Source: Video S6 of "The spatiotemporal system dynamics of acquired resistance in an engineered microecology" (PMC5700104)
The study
The authors engineer two non-motile E. coli strains. The killer constitutively makes the diffusible signal AHL; in the prey, AHL bound to LuxR switches on lysis protein E. Arabinose and IPTG induce LuxR. They film plates to study growth and survival of prey in space and time.

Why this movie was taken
Prey colonies picked from earlier prey-killer plates were regrown and tested again against killer. Videos S6-S8 use two isolates whose plasmid carries an IS10 transposase insertion in the protein E gene. Which isolate this is, and whether arabinose and IPTG are present, is not stated in the available text. Prey was spread over a rich LB agar plate and killer dotted at the centre. A flatbed scanner at 37 °C took one image per hour; the printed clock runs 0 to 100 hr. Standard plates are 8.5 cm wide. This is a plate scan, not fluorescence. Red tint is probably a computed overlay of the rate of brightness change, described for Videos S1 and S4.

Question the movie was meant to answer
How does this prey isolate grow across the plate over time with killer at the centre?

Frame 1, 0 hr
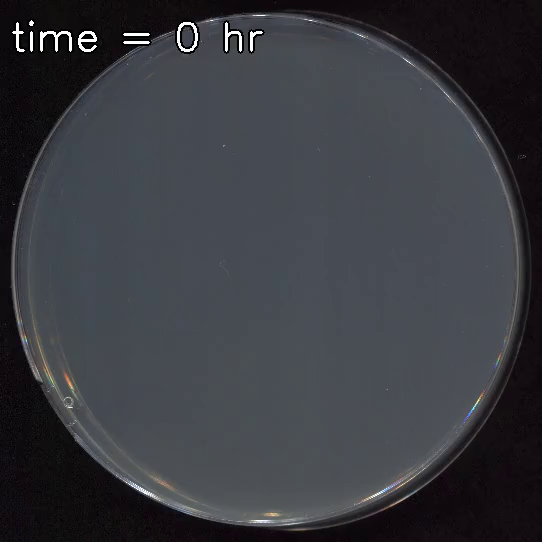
Two non-motile E. coli strains share this plate: prey spread across the rich agar, and killer dotted at the centre. Because neither swims, each cell's descendants stay close to where it landed, and the strains interact over distance through AHL. Killer makes AHL constitutively, and it should spread outward through the agar, taking very roughly half a day to cover the first centimetre for a molecule this small and disproportionately longer beyond, because diffusion time grows with the square of distance. In the parental prey, AHL binds LuxR and the complex switches on protein E, which in other work targets MraY, an enzyme making cell-wall precursors (PMC11126076), so growing cells burst. Killing therefore needs signal, enough LuxR (raised by arabinose and IPTG, whose presence here is not stated) and an intact E gene.

This prey descends from a colony that grew on an earlier prey-killer plate, and IS10 interrupts its E gene. If that insertion abolishes lysis, the prey should grow right up to the killer; if some E function remains, a cleared or delayed zone should surround it.

At 0 hr neither population is dense enough to scatter visible light: the agar is uniformly clear, with no lawn, colonies or central killer spot. The cells are probably in lag or their first divisions, and any AHL is invisible to the scanner, so resistance cannot yet be judged.

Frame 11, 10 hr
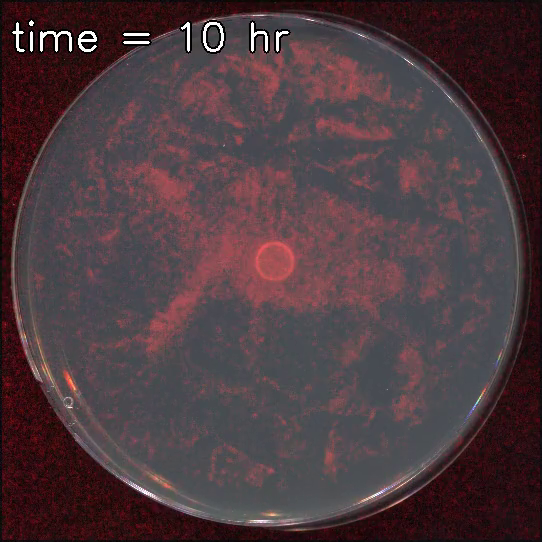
The killer becomes dense enough to scatter light first, and the prey lawn follows within about three hours. By 7 hr the killer brightens across its whole 6-7 mm spot. By 10 hr its rim is brightening faster than its middle, probably because crowded inner cells are running short of nutrients or oxygen while edge cells still draw on fresh agar, though drying may also have left more cells at the rim.

Prey brightening, faint at 8 hr, spreads across much of the plate by 10 hr. Its lag behind the killer fits a sparser inoculum needing more doublings to become visible. The irregular patches and streaks probably record uneven spreading, since they do not form rings around the killer.

Where AHL should be highest, prey is growing right up to the killer, with no cleared or delayed zone. That favours loss of E-driven lysis, but lysis could still come later, and without inducers LuxR might simply be too scarce.

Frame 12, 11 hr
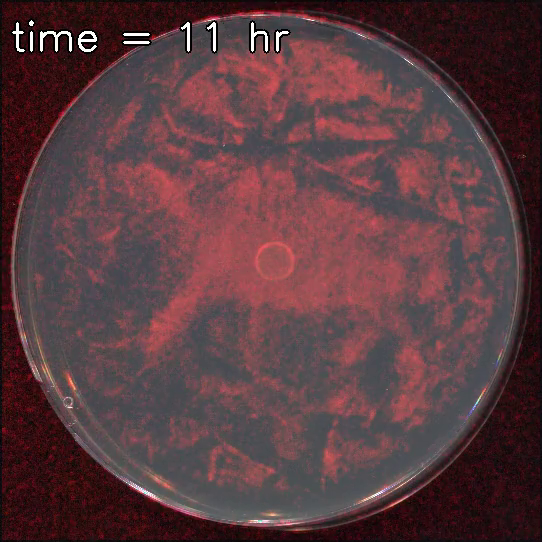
The prey lawn is now in its fast visible growth phase, and the killer keeps growing beside it. Within an hour prey brightening has strengthened and filled many gaps, mostly by intensifying and thickening patches already present. That suits non-motile cells multiplying where they were spread: sparser areas need extra doublings before they scatter enough light, so they join later. The remaining gaps are straight-edged streaks and irregular areas, many far from the killer, which supports uneven plating over AHL-driven killing.

The killer's rim still gains density fastest, and its interior now gains about as fast as the prey touching it. The killer stands out less because the prey has caught up in rate, not because the killer has clearly slowed. Its edge cells probably still draw on fresh agar, though neighbouring prey must now be starting to compete for it.

Prey touching the killer gains density faster than much of the distant lawn. This strengthens the case against early lysis there, but cannot separate a broken E gene from too little LuxR.

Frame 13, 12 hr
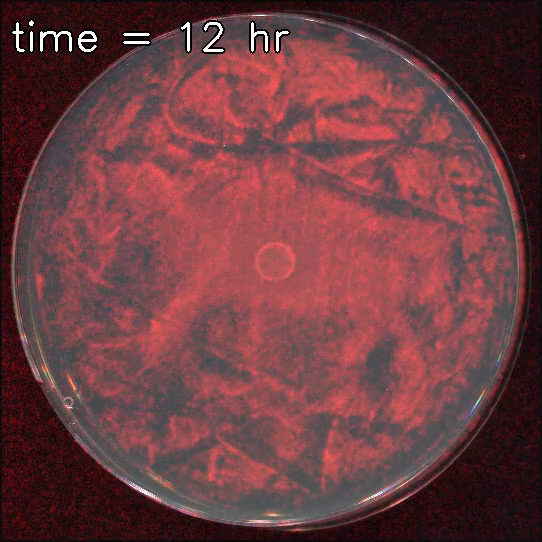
The prey population is still accelerating across the plate, and sparser patches are now catching up. Over this hour many slow areas between the killer and the plate edge join in and early patches brighten faster, leaving mainly narrow streaks, a few islands and a thin outer margin. Filling within this fixed pattern fits resident cells reaching visible density after extra doublings, since non-motile cells could not cross centimetres in an hour.

The lawn around the killer is still gaining density up to the spot's edge, on average at least as fast as the lawn farther out, although individual outer patches now gain faster. The central prey was among the first to thicken, so local nutrient or oxygen limits should reach it first, but they do not yet show. There is no graded, killer-centred ring of slower growth to suggest AHL-driven lysis.

The killer also gains strongly this hour, its rim faster than any neighbouring prey. Both strains therefore still find enough nutrient at their shared border. Prey density is rising there too, which excludes large losses, though a few cells could still be lysing.

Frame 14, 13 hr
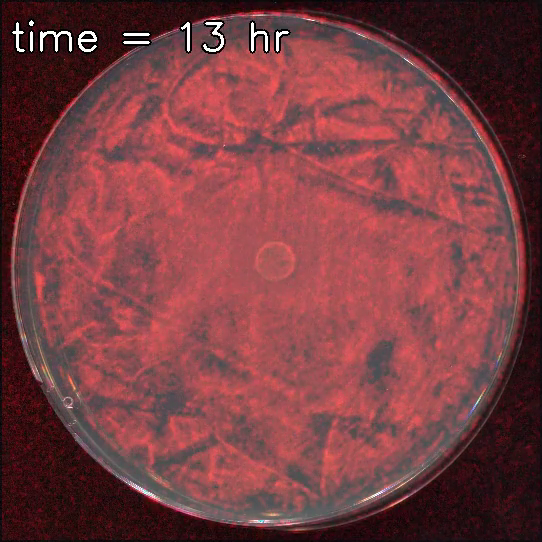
Late-starting prey now catch up, so growth rates even out across the lawn. The largest gain is in the sparse sector on one side of the killer: areas that were barely brightening at 12 hr have filled in almost to the plate edge, while the early, fast band beside them no longer stands out. Sparse residents have probably reached visible density just as denser neighbours begin to feel nutrient or oxygen limits. Thin streaks and a few compact islands still lag, sharply bounded, as expected if very few cells were deposited there and non-motile neighbours cannot invade.

Prey touching the killer still gains density, though somewhat more slowly than many outer patches. By the earlier rough estimate, AHL could by now have reached prey about a centimetre away, yet no cleared zone has opened. Weak lysis could contribute to the slower centre, but its earlier thickening explains it equally well. On another of the authors' plates, with parental prey around killer, the bordering prey is already lagging the distant lawn by 12 hr and is clearly dimmer by 15 hr; no such shadow has formed here, though the two plates may differ in inducers.

The killer's rim is beginning to lose its lead over its interior, so its edge cells are probably starting to meet local limits while the spot as a whole keeps gaining.

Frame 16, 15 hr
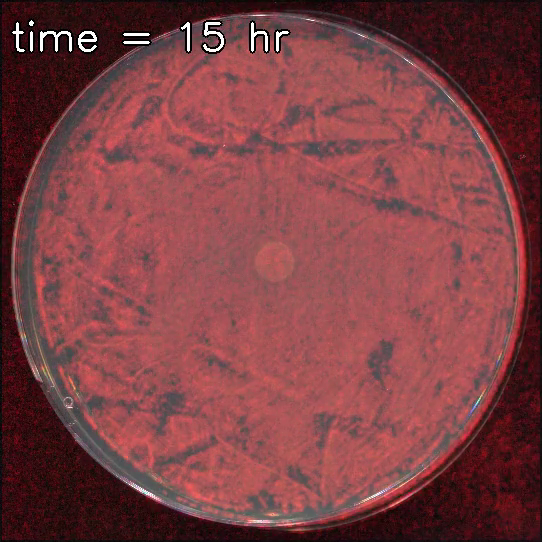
The prey lawn is leaving its fast growth phase and becoming more uniform. The strongest gains fade through 14 hr, and by 15 hr most of the lawn brightens at a similar, moderate rate. Dense areas are probably running short of nutrients or oxygen, while sparser cells, especially toward the margin, still catch up. The gaps shrink and break into smaller islands, as expected if scattered residents grow into local patches, perhaps helped by slow expansion from their borders.

The killer's rim no longer stands out in growth rate, while its interior keeps gaining a little faster than the adjoining prey. Rim and centre have probably converged because the edge has used its share of fresh agar, and the killer as a whole still has nutrient to grow on. Some apparent gain may be a scanner shift, since the area outside the plate also brightens at 15 hr.

Prey still meets the killer with no cleared ring. Another two hours of likely AHL exposure without visible killing further favours resistance, although scarce LuxR remains possible.

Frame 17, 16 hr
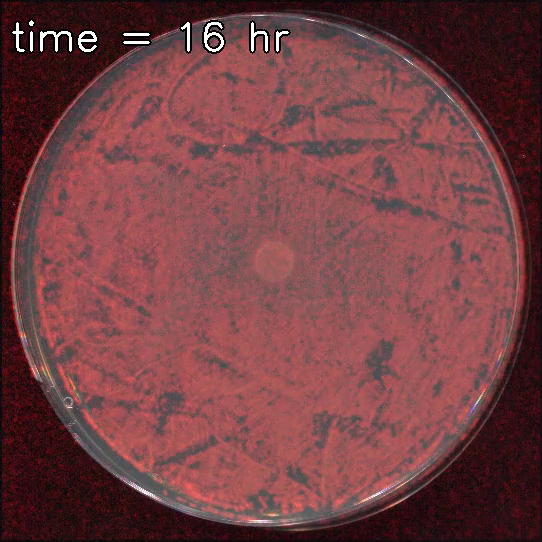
Prey growth is slowing across the lawn, most clearly around the killer. Many small patches within about 1-2 cm of the spot now barely brighten, while the outer lawn still gains moderately and a few stretches near the margin gain fastest. The central prey thickened early, so it has probably drawn down its nutrients or oxygen first, with the killer as an extra consumer. For the first time, though, the slow zone is loosely killer-centred, so AHL-driven lysis or the burden of making LuxR and other circuit products could contribute. Its patchy, lopsided shape and the absence of clearing favour depletion, and slower brightening is not cell loss.

The killer still gains density, about as fast as the outer lawn and faster than the prey touching it. It is therefore not yet held back as strongly as its neighbours, perhaps because its cells sit in a thicker colony or use nutrients differently. Sparse gaps look larger again, but the area outside the plate has also dimmed, so a scanner shift probably exaggerated some of the gap filling seen at 15 hr.

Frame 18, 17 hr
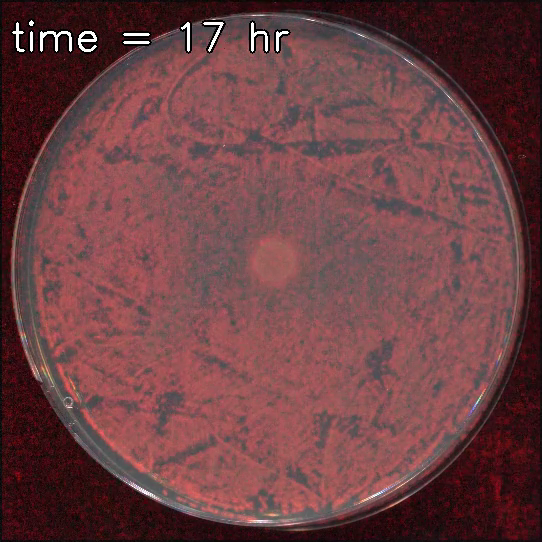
Prey around the killer keeps slowing, and the slow zone spreads outward, now reaching roughly 2 cm on some sides. It remains lopsided, with prey on one side of the spot still gaining moderately and a few stretches near the margin gaining fastest. Early-thickening lawn is probably running out of nutrients or oxygen. AHL-driven lysis or circuit burden could add to this, but no clearing has opened.

The killer spot now gains more than the slowed prey around it, and a new band about 1 mm wide brightens just outside its former edge. This could be killer cells pushing outward as the colony expands, or bordering prey gaining density; the scan cannot tell the strains apart. Either way, this contact zone, where AHL should be highest, shows net gain, which argues against strong lysis there. A patchy scanner shift outside the plate does not readily explain so local a ring, though one interval cannot show that it will last.

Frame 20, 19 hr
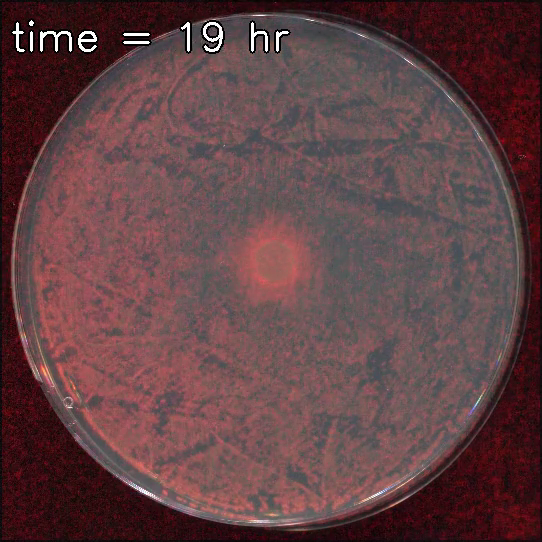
The tissue-scale behaviour of the lawn now splits in two: most prey slows toward stationary phase, unevenly, while a fast-changing halo spreads from the killer into the surrounding lawn. The halo reaches about 2 mm beyond the spot at 18 hr and 3-4 mm at 19 hr, strongest near the killer and fading outward. Non-motile killer cells could hardly advance a millimetre per hour, so resident prey is probably responding to something diffusing outward. AHL crossing a response threshold is a good candidate; a metabolite or pH change could also do it.

The halo is a gain, not a loss: prey next to the killer brightens more than twice as fast as prey about a centimetre away. The killer spot brightens alongside it, so killer and adjoining prey may be entering the same change, with the spot as its starting point. Prey may be regrowing on a newly usable nutrient, or changing cell shape or contents through AHL-LuxR.

Prey gaining brightness where AHL should be highest is the opposite of what strong E-driven lysis would do. Resistance is therefore favoured, although a minority of lysing cells could be hidden beneath the gain.

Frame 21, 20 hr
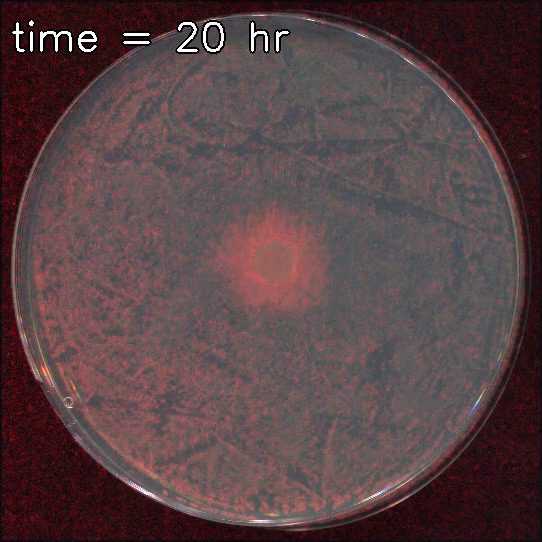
Prey near the killer keeps responding while the rest of the lawn settles toward stationary phase. The halo now reaches nearly 5 mm beyond the spot, up from 3-4 mm, so its edge advances a little over 1 mm per hour and shows no sign of slowing. A threshold set by simple diffusion from a steady source should slow with distance. Killer output may therefore still be building up, or prey may be becoming more sensitive as it slows. AHL remains a good candidate, but a spreading metabolite or pH change would look similar.

The halo is wider and more even, and prey next to the killer has gained brightness for several hours, so this is a sustained response. The killer, which brightened through the preceding hours, barely changes in this one. Distant lawn fades most on the side that slowed earlier, although dimming outside the plate exaggerates this.

No clearing has opened, and prey beside the killer is becoming brighter than the distant lawn. That weighs against rapid or extensive lysis; further growth and altered cell optics are the main readings left.

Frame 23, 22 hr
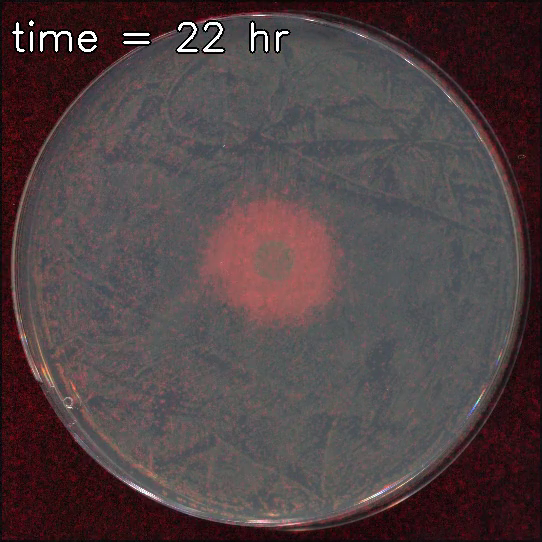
Prey keeps being recruited into the response around the killer at a steady pace. The halo reaches roughly 6 mm beyond the spot at 21 hr and 7 mm at 22 hr, the same rate of a little over 1 mm per hour. A signal spreading only by diffusion from a fixed source should already be losing speed, so rising killer output, growing prey sensitivity or help from the prey itself remains likely; AHL, a metabolite or pH change could each be the trigger.

The response also evens out: the especially active rim beside the killer fades into the rest of the halo, while the outer border sharpens. Prey probably responds over a narrow signal range, as cooperative LuxR activation could produce, and the earliest responders may be settling.

Most other prey barely changes now, suggesting stationary phase, with residual activity in sparse patches. The front therefore enters lawn that had already quieted and makes it brighten again. Because protein E kills mainly growing cells, this timing would limit lysis even if some E function remained. The brightness gain and the lack of clearing argue that little lysis is happening.

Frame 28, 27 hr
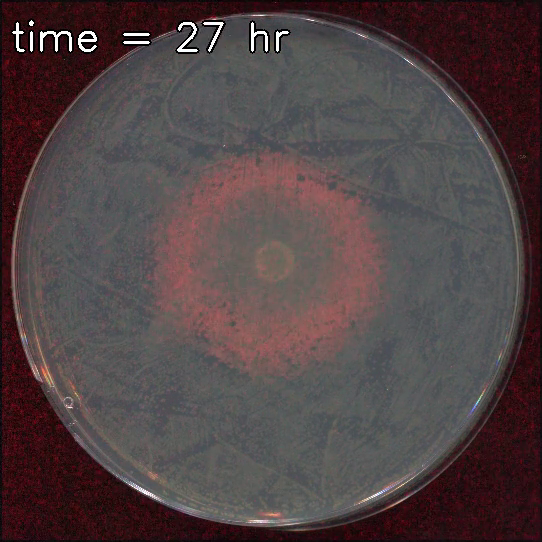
Prey responds to the killer as a spreading wave, with each patch active for several hours and then settling. The front moves from about 7 mm beyond the spot to roughly 15 mm by 27 hr, averaging 1.5 mm per hour and slightly quickening. A diffusing trigger such as AHL remains plausible, but this pace suggests rising killer output or increasing prey sensitivity; a spreading metabolite or pH change also remains possible.

From 25 hr the inner prey quiets, and by 27 hr it is nearly unchanging out to about 6-7 mm, leaving a ring. Those cells have probably completed the change or exhausted their resources. Sparse gaps change much less than the lawn inside the ring, so the response depends mainly on prey cells and is not simply a change in the agar.

Behind the wave the lawn is continuous and brighter: near the killer it has gained roughly half as much again as in its whole main growth phase. The gain is mostly at longer wavelengths, whereas the first growth also brightened the lawn at short ones, so the prey has not simply repeated its earlier growth. Added cells probably contribute, together with altered cell optics, a pigment or a changed medium. Net loss by lysis is excluded here, though a few lysing cells could be hidden.

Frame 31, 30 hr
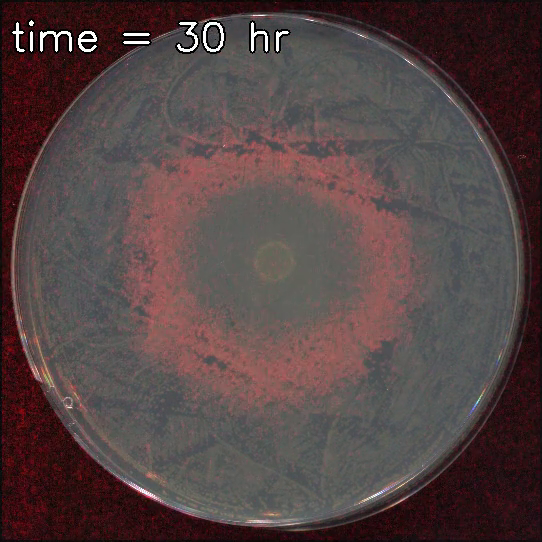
Prey keeps relaying or receiving an outward-moving trigger, and the responding ring widens as it travels. Its front moves from about 15 mm to roughly 20 mm beyond the killer spot, near 1.7 mm per hour and still not slowing, while the quiet zone behind it grows more slowly, from 6-7 to about 9 mm. Outer prey therefore stays active for longer. A purely diffusing trigger should lose pace over this distance, so rising killer output, greater prey sensitivity, or a metabolite released by the responding prey itself probably helps; AHL remains a candidate.

On one side, prey beyond a cell-poor streak begins to respond while the streak itself stays quiet. The trigger evidently crosses bare agar, and cells need not touch to pass it on.

Behind the ring, the lawn is continuous and more even than distant, mottled lawn. That suggests prey gained density or changed optically, and weighs further against mass lysis. The killer barely changes in size.

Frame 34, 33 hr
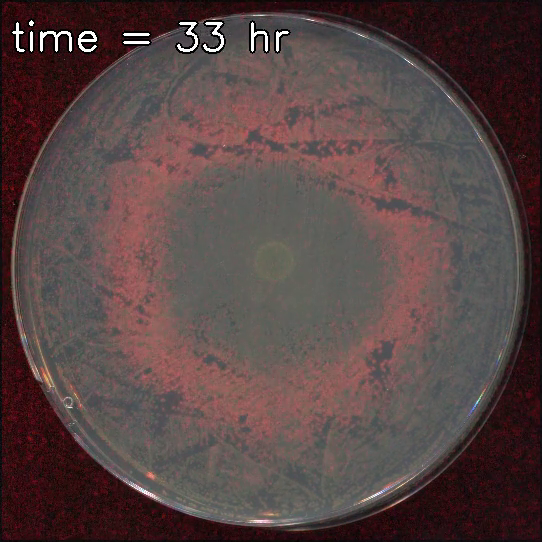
Prey now behaves like a lawn crossed by a travelling wave. The front advances from about 20 to 25 mm beyond the killer spot, close to 1.8 mm per hour, while the quiet zone behind it grows from about 10 to 12-15 mm. Both edges now move at similar speeds, so each patch probably stays active for roughly 5-6 hours; the widening I reported at 30 hr, and the longer outer activity I inferred from it, has not continued.

A front this steady, this far out, is hard to explain by AHL spreading passively from the killer. Prey probably helps carry it, for example by releasing a metabolite or shifting pH, or its sensitivity rises with age. In LB, E. coli is known to turn the medium alkaline late in growth (PMC7693008), so a pH-linked change is realistic, though nothing here reports pH. Prey beyond the cell-poor streak now responds strongly, so the streak does not stop the change; the trigger may cross nearly bare agar or pass around its ends.

Some prey around small gaps stays active after neighbouring lawn quiets, perhaps because it has more leftover nutrient. The lawn left behind stays continuous up to the killer, so net clearing is still absent; further growth or altered cells remain likelier than mass lysis.

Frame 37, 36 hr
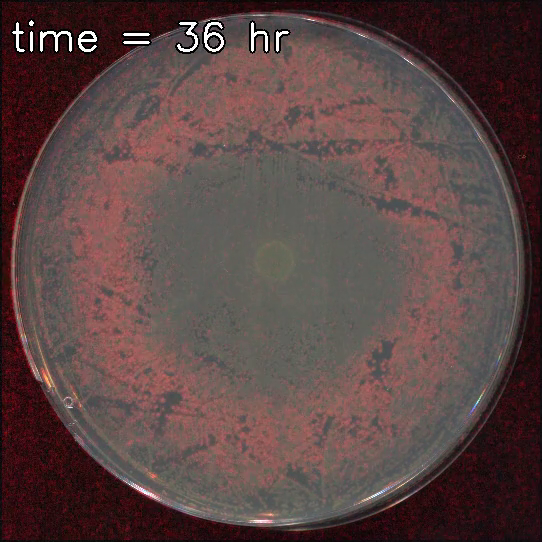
Prey carries the response toward the plate margin in every direction, with local differences in timing. Since 33 hr the front has gone from about 25 mm beyond the killer to roughly 29-32 mm all around, gaining 3-6 mm depending on direction. A ring that stays this nearly circular, centred on the killer, still points to a killer-set start or gradient, while the uneven gains suggest that prey density, leftover nutrient or local agar conditions tune how readily cells respond. Patches could also be entering the change in sequence without passing a trigger on.

Inner prey keeps settling: the quiet zone reaches about 17-19 mm, lagging slightly beside the cell-poor streak, where cells may keep nutrient longer. Small cell-poor gaps persist within the responding ring. The killer is unchanged and the settled lawn remains continuous and brighter than the lawn still ahead of the front, so extensive lysis looks unlikely.

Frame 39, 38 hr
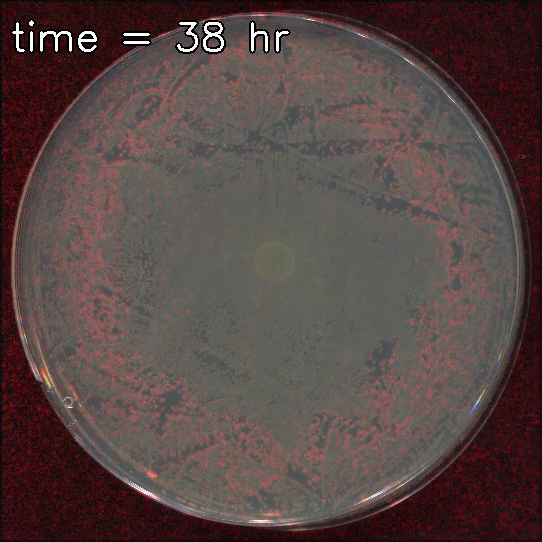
Prey is now leaving the active state faster than new prey enters it, so the ring narrows as its front nears the margin. The quiet zone grows from about 17-19 to 21-24 mm beyond the killer on all sides, more than 2 mm per hour, while outer prey begins responding weakly and patchily. The front is now roughly 30-34 mm out in most directions, with little lawn left ahead of it.

The sector beyond the main cell-poor streak fades widely over both hours, with no single sharp edge crossing it, whereas prey on the opposite flank of the plate stays more active. The 5-6 hours of activity I estimated at 33 hr therefore looks too long for much of the outer lawn, where 3-4 hours fits better. Prey there may be reaching a shared nutrient or oxygen limit, or completing a smaller response.

The activity that remains often borders gaps, where cells probably share leftover nutrient with fewer neighbours. That favours late growth over lysis, though changing cell optics remains possible. The settled lawn stays continuous up to the killer, which is unchanged.

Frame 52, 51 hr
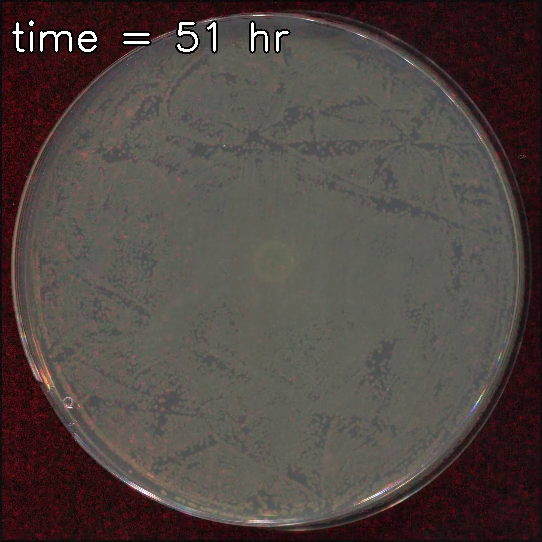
Prey completes its response and the whole lawn settles, most likely into stationary phase. By 40-42 hr the wave reaches the plate margin, lasting longest and strongest on one side. By 44 hr only a thin marginal strip there is clearly active, and by 47 hr it has faded. A brief partial return at 48-49 hr is gone by 51 hr and is probably scanner variation, since the area outside the plate brightens too.

Outer prey now resembles the even inner lawn, so one change has probably passed through nearly all of it. The cell-covered lawn is brighter by about half of what it gained in its main growth phase and more even, as expected if thinner patches grew further toward a shared limit, while the bare gaps stand out more sharply. Isolated colonies inside one large gap stay faintly active, probably growing slowly on nutrient few neighbours share. Together these favour late growth, though altered cell optics probably also contributes because the gain is mainly at longer wavelengths.

The killer keeps its size, and prey still meets it without clearing. AHL has probably had ample time to act, so this isolate behaves as resistant; a disrupted E gene is the likeliest reason, unless LuxR was never induced.

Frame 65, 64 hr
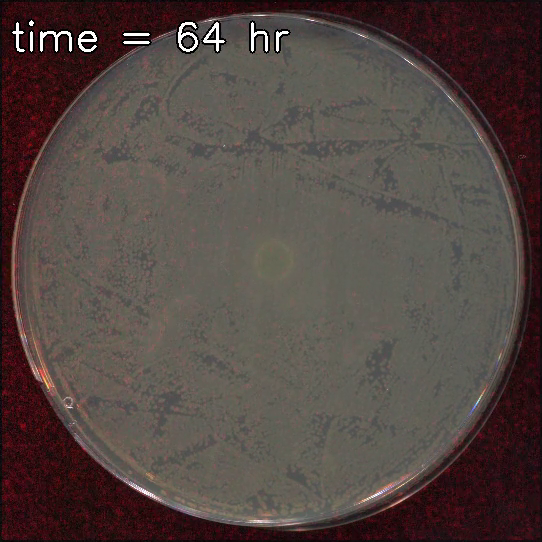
Both strains now persist without visible net change, as expected of a lawn in stationary phase. Over these 13 hours, prey neither clears nor fills in: the lawn stays continuous up to the killer spot, which keeps its size, and the cell-poor streaks keep their outlines. Faint, scattered activity around the killer and over one side of the plate at 53-55 hr fades by 58 hr, and a similar speckle is back at 64 hr. With no moving front, this is probably scanner variation, not a second wave.

The isolated colonies that were still active inside one large gap at 51 hr are now much quieter, probably because they too have run short of usable nutrient or slowed as wastes built up.

The absence of late clearing fits resistance but adds only modest support, since protein E kills mainly growing cells and this prey has largely stopped growing. Scarce LuxR also remains possible. Unchanged density does not show that every cell is alive, because dead but intact cells would still scatter light.

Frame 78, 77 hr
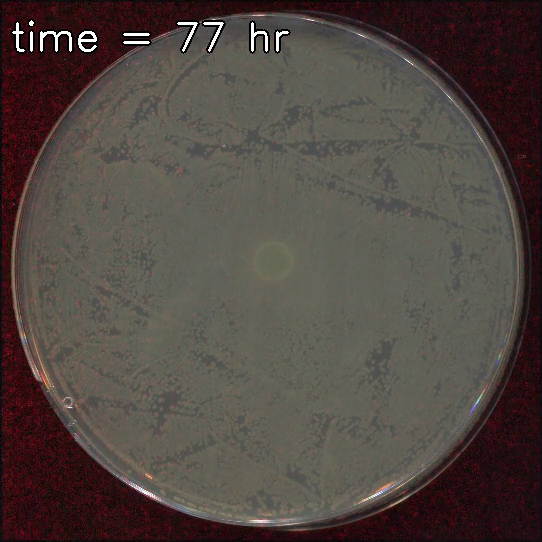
Both populations remain essentially settled. Over these 13 hours lawn and killer brighten by only about a twentieth of the total gained so far, while the nearly bare gaps do not, so a little slow growth or drying of the cell layer may continue. Prey still meets the killer without clearing, and the cell-poor streaks and the small colonies inside the gaps keep their outlines. Non-motile cells cannot recolonise bare agar by swimming, and too little usable nutrient probably remains for them to grow into it. Faint activity along some gap and colony borders from 66 to 71 hr is largely gone by 77 hr. It could be slow residual growth, but the bare plate wall changes too, so scanner or agar variation is likelier.

The killer spot keeps its size, although its rim stands out slightly more by 77 hr. Ageing cells or drying of the colony could do this without growth, and the effect is small.

The long quiet supports durable coexistence, but it does not strengthen the case for a broken E gene much, because non-growing prey would resist E-driven lysis anyway.

